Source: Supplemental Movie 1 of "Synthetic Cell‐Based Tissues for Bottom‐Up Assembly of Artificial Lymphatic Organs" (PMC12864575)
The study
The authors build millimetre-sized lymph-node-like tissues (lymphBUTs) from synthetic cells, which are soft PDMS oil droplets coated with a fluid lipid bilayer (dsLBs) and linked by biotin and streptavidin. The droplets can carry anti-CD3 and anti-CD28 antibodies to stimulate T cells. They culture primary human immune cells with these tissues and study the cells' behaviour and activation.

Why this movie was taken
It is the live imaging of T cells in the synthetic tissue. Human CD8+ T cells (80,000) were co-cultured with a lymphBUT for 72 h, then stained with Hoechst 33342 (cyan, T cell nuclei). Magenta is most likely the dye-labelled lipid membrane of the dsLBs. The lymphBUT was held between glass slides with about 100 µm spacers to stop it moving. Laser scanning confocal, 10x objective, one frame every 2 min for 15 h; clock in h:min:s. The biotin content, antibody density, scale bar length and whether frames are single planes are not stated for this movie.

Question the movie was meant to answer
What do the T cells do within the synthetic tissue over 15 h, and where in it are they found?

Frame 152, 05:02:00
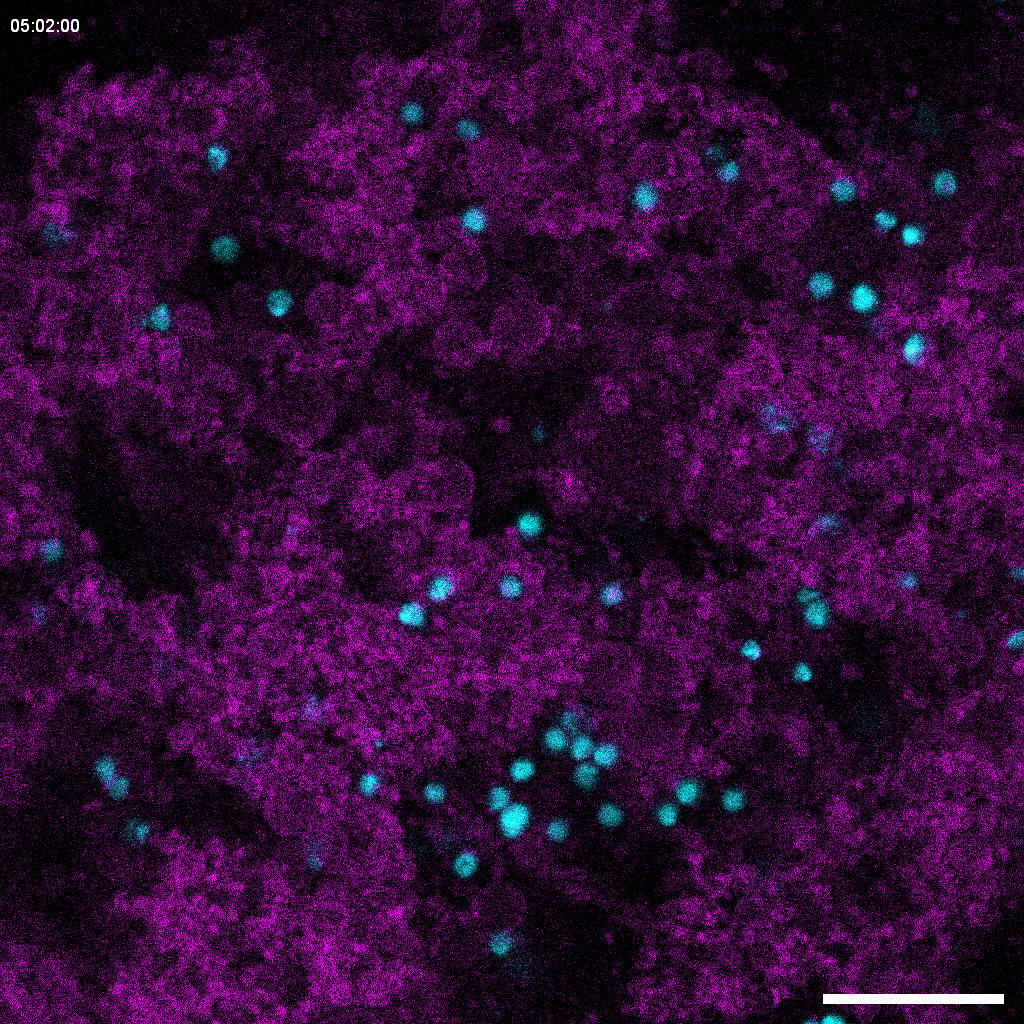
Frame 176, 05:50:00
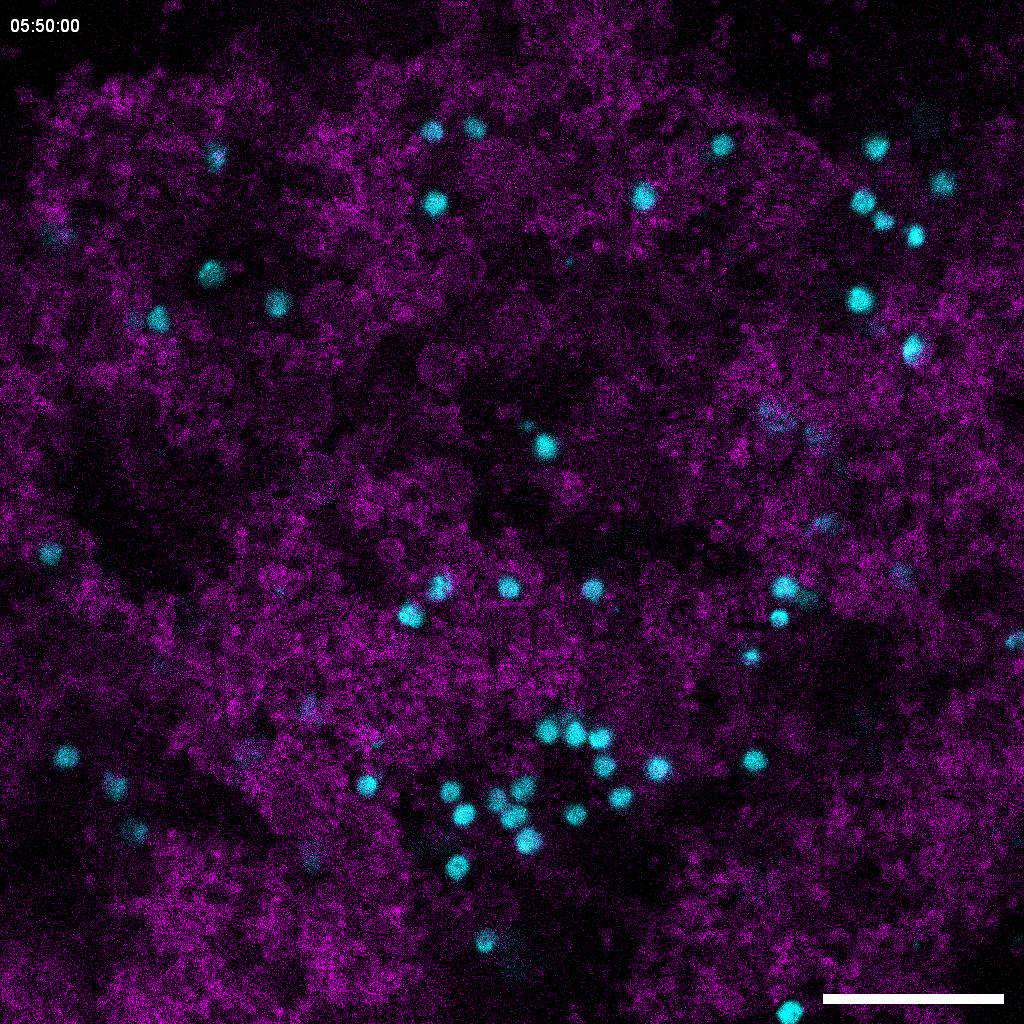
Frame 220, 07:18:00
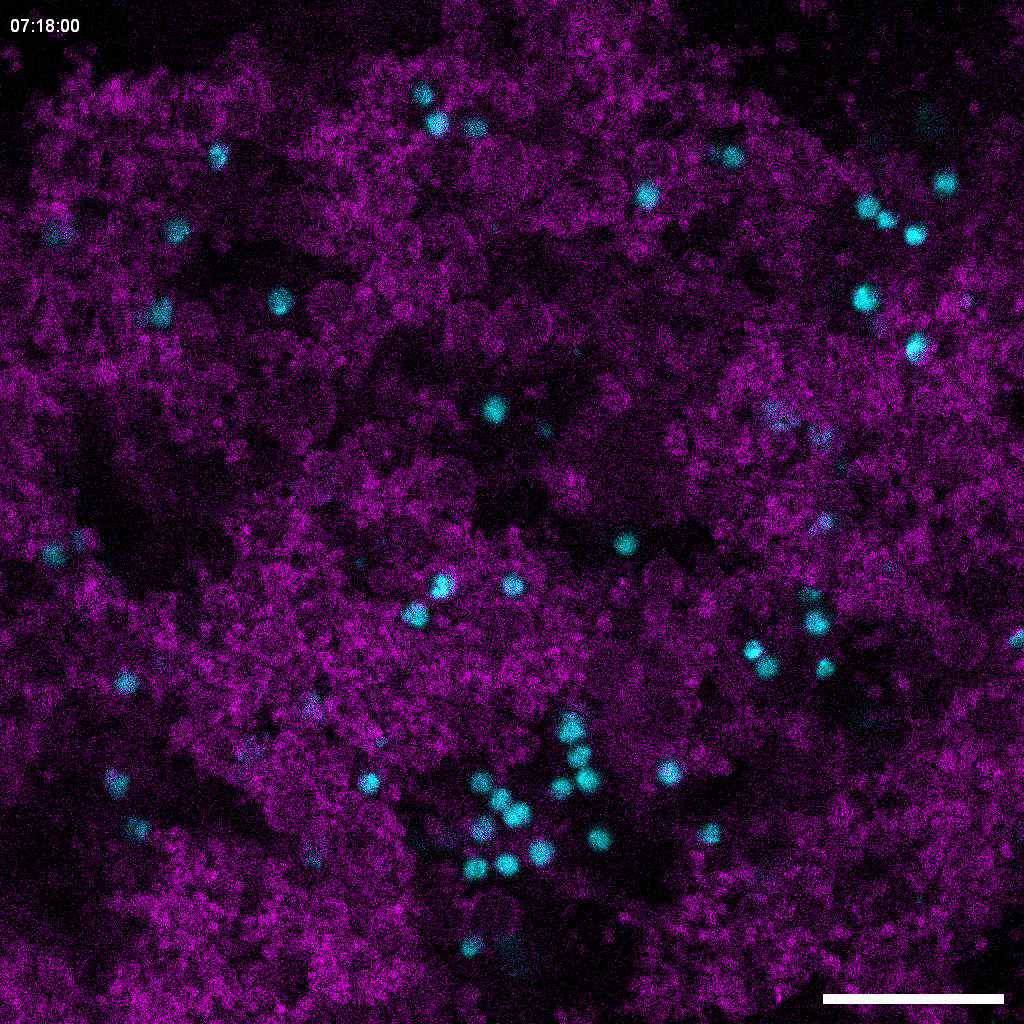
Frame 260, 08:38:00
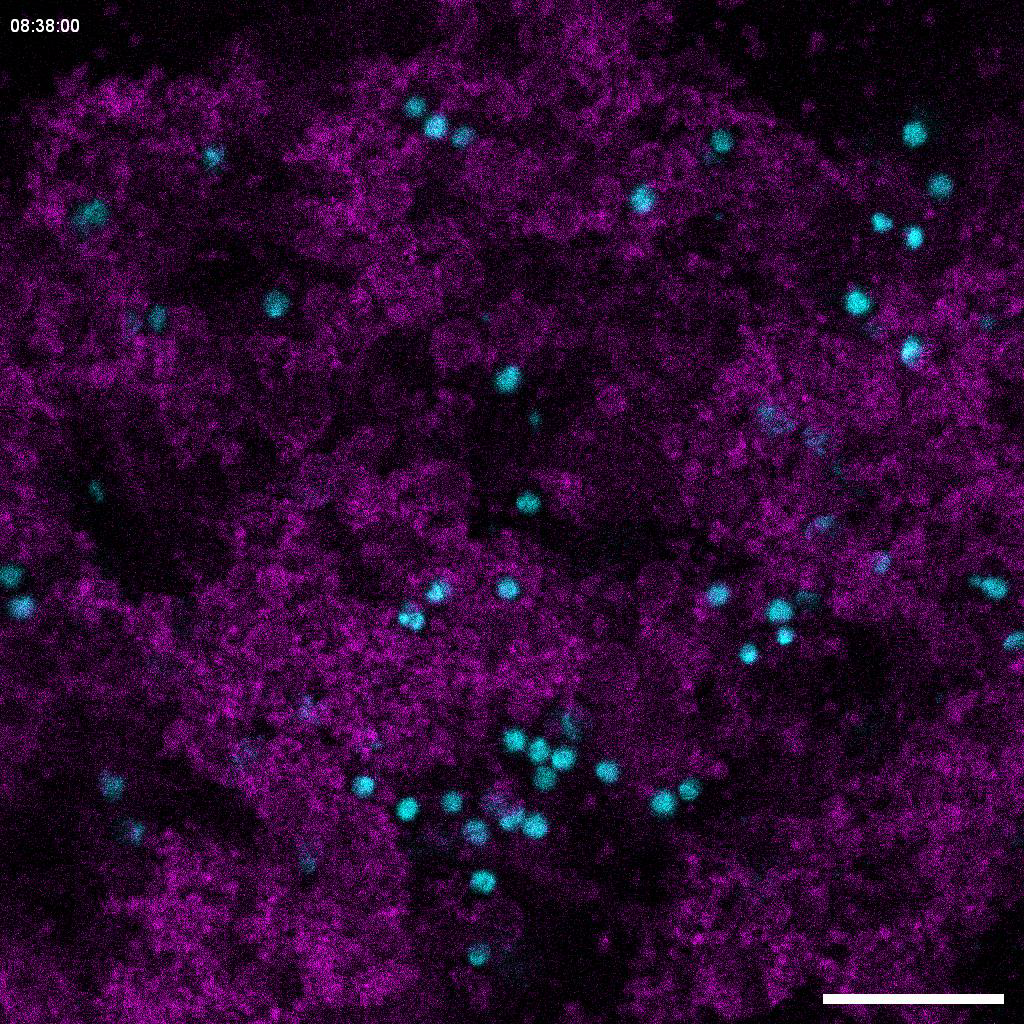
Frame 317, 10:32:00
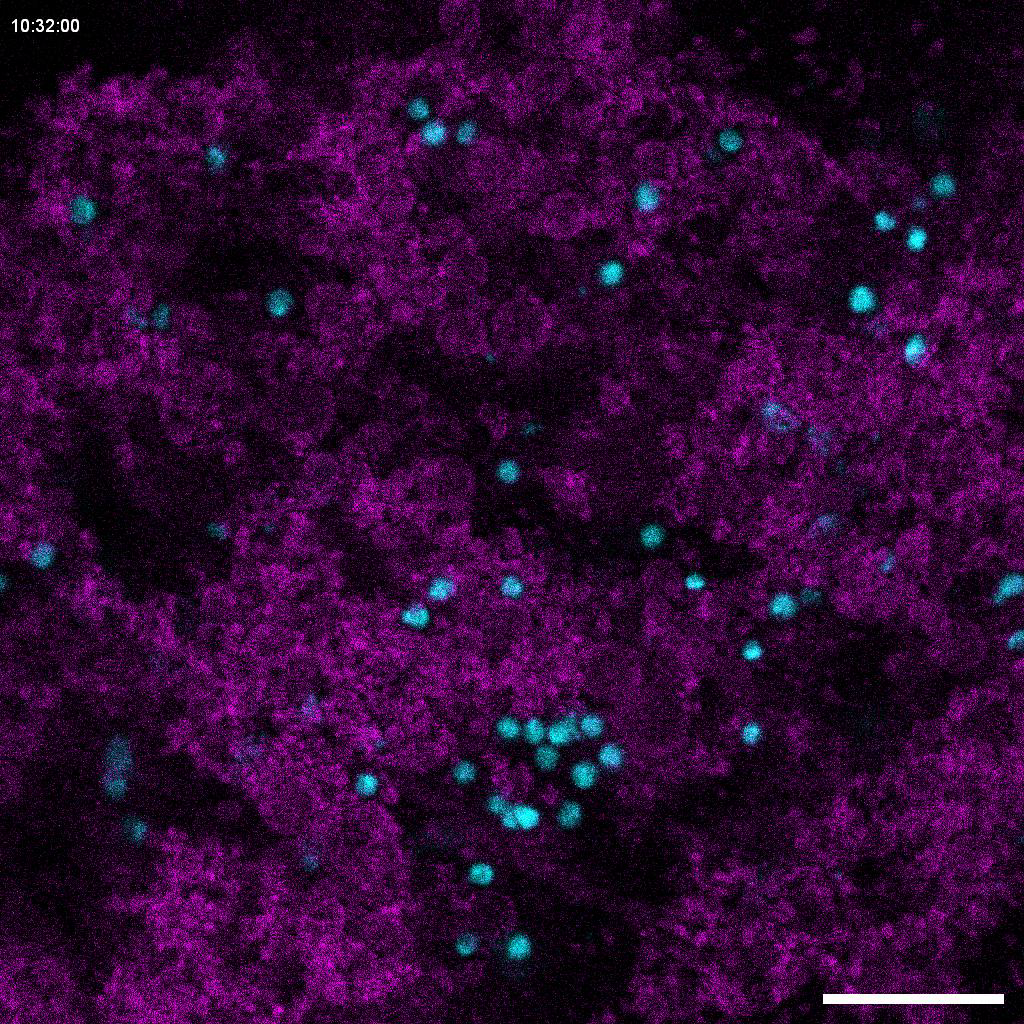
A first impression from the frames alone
Four T cells form an L-shaped group that keeps its handedness while it swings by about a quarter turn. In the sampled frames from 5:02 to about 14:34, three nuclei stay in a line about one nuclear diameter apart. The fourth stays beside the same end, always on the same side and at roughly a right or wider angle. The line swings from nearly level to upright and back (for example 7:18, 9:50, 14:20), and the fourth swings with it. The notes record that the group turns together, but not that its internal geometry survives. Three in a line is not the compact packing that fluid, mutually adhesive cells should relax into, and the joints neither slide nor flip. This is a guess, but the contacts may be pinned rather than fluid, for example by stable adhesion patches, by shed droplet lipid or streptavidin bridging the cells, or because all four sit on one droplet that turns. A line of three is already present by about 2:52, but its identity before 5:02 is inferred.

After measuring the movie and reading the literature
Four T cells locked in a bent chain
In one group in one movie, four human T cells stayed together as an L-shaped chain that kept its spacing, order and handedness for about eight hours while it swung through roughly a quarter turn, as if the joints between the cells flex a little but do not slide.

In a droplet-poor gap of this synthetic lymph node, three T cell nuclei form a line and a fourth sits beside one end. The first reader thought the L shape was kept while the group swung. Tracking every frame bears this out for this one group, with a correction.

The line of three lasts from about frame 84 to the end, more than 12 h. The fourth cell is not constant from 5:02: the dim cell then beside the line leaves and another replaces it at about frames 163-169, settling by frame 188. From then the group of four holds for 8.4 h. Neighbour spacing stays at 25-26 px with less than 1 px variation, the corner turns 95±9.5 degrees, and handedness never flips while the axis ranges over nearly 100 degrees. The corner bond follows the axis (r=0.96). The other joint is less fixed: its average drifts by 25 degrees, and over 2 min the bonds wobble largely independently. These are joints with give, not a rigid body.

Such contacts are exceptional here. Of 429 contact bouts, 3 exceed 500 min and they are this chain's three bonds. Only one other trio stayed close for over two hours, and it did the opposite: its angle changed widely while its axis hardly turned.

A turning droplet in the imaged plane is not the cause. Surrounding membrane texture does not turn, in a search that recovers imposed turns, and no droplet appears when frames are averaged in the group's own frame. Caging alone should not fix bond lengths. The best reading is contacts that bend but do not slide.

What the bond is made of is untested: natural adhesion, streptavidin bridging and sticky unhealthy cells all fit. Gap cells move without persistence at 2-min sampling: none of 30 tracks is superdiffusive, and 17 are subdiffusive. So the swing may be passive, but that is inference. Part of the angular scatter is imaging jitter, and everything is a projection.

The paper's text does not describe this, nor do Figs 2 and 3. Fig. S2B, which shows traces, could not be opened. Stable homotypic CD8 contacts through LFA-1/ICAM-1 are known, as are angle-restricted joints in lipid-coated colloids. What remains new is the measurement of joint geometry in one living chain. With n=1, it is a new case of a known kind.

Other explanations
1) All four sit on one turning droplet: 0.06. Against: membrane signal at the cells is near background and no droplet appears in the co-rotating average. Four nearby regions best fit 0 deg at all six times while the axis goes from 7 to 86 deg; the same search recovers imposed turns of 20, 40 and 80 deg exactly, in 3 of 3 regions tested. An out-of-plane or unlabelled object is not excluded.
2) Caged by a pocket, not bonded: 0.10. For: tissue borders the group, and many gap tracks are subdiffusive (17 of 30). Against: bond length varies by under 1 px through the swing and a drift of about 70 px; the one other durable trio has loose spacing and a changing angle.
3) Streptavidin, shed lipid or antibody bridging the cells: 0.12. Gives the same geometry. No magenta enrichment at the joints; streptavidin was not imaged.
4) Dead or dying sticky cells: not excluded; a possible cause under the best reading rather than a different geometry. Nuclei stay round and unfragmented; no viability dye.
5) Chance or tracking artefact: under 0.03. 3 of 429 bouts exceed 500 min and all belong to this chain.
6) Sibling cells never fully separated: 0.04, for part of the trio only. No division seen; the fourth arrives from elsewhere.

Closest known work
Nearest opened: PMC11893764 (passages): SLAMF7 signals increase stable homotypic CD8 T cell clusters, also on antibody-coated microspheres, and ICAM-1 blockade abolishes the tight contacts. Same: stimulated CD8 cells, stable T-T contacts. Different: cluster number and size, not joint geometry.
PMC6143661 (opened, passages): LFA-1/ICAM-1 dependent CD8 aggregation; blockade disperses it. Same adhesion; no joint geometry in the passages read.
PMC10339793 (opened, passages): lipid-coated colloids with surface-mobile DNA, free versus angle-restricted bonds. Same physical distinction; no cells.
Abstract only: PMC9763627 (red cell cross-bridge migration), PMC8867909 (reconfigurable colloidal molecules).
Left as new: the measured hours-long keeping of bond length, order and handedness in one living T cell chain while it turns. Source: PMC12864575, opened, does not report it in the text searched.

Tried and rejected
- Membrane texture turning with the chain: rejected, with a positive control. The control imposes the turn on the image itself, so it tests the search, not a faint droplet.
- Same fourth cell from 5:02: rejected.
- Short-window comparison: does not discriminate. Chance trios (up to 82 min) have angle SD 2-36 deg. Only persistence through a large turn does, and only 1 other trio was long enough to compare.
- My first claim that gap cells have linear MSD was too strong: median exponent 0.78, 17 of 30 subdiffusive. The D of 0.013-0.020 um2/s used ten hand-picked fast tracks and an assumed bar, so I no longer lean on it.
- The apparent -50 deg bend at frames 210-221 was my tracking error (fixed).
- The generic linker broke tracks.
- A check, meant to view the comparison group, was cropped too low and shows only two of its cells at the edge; not used.

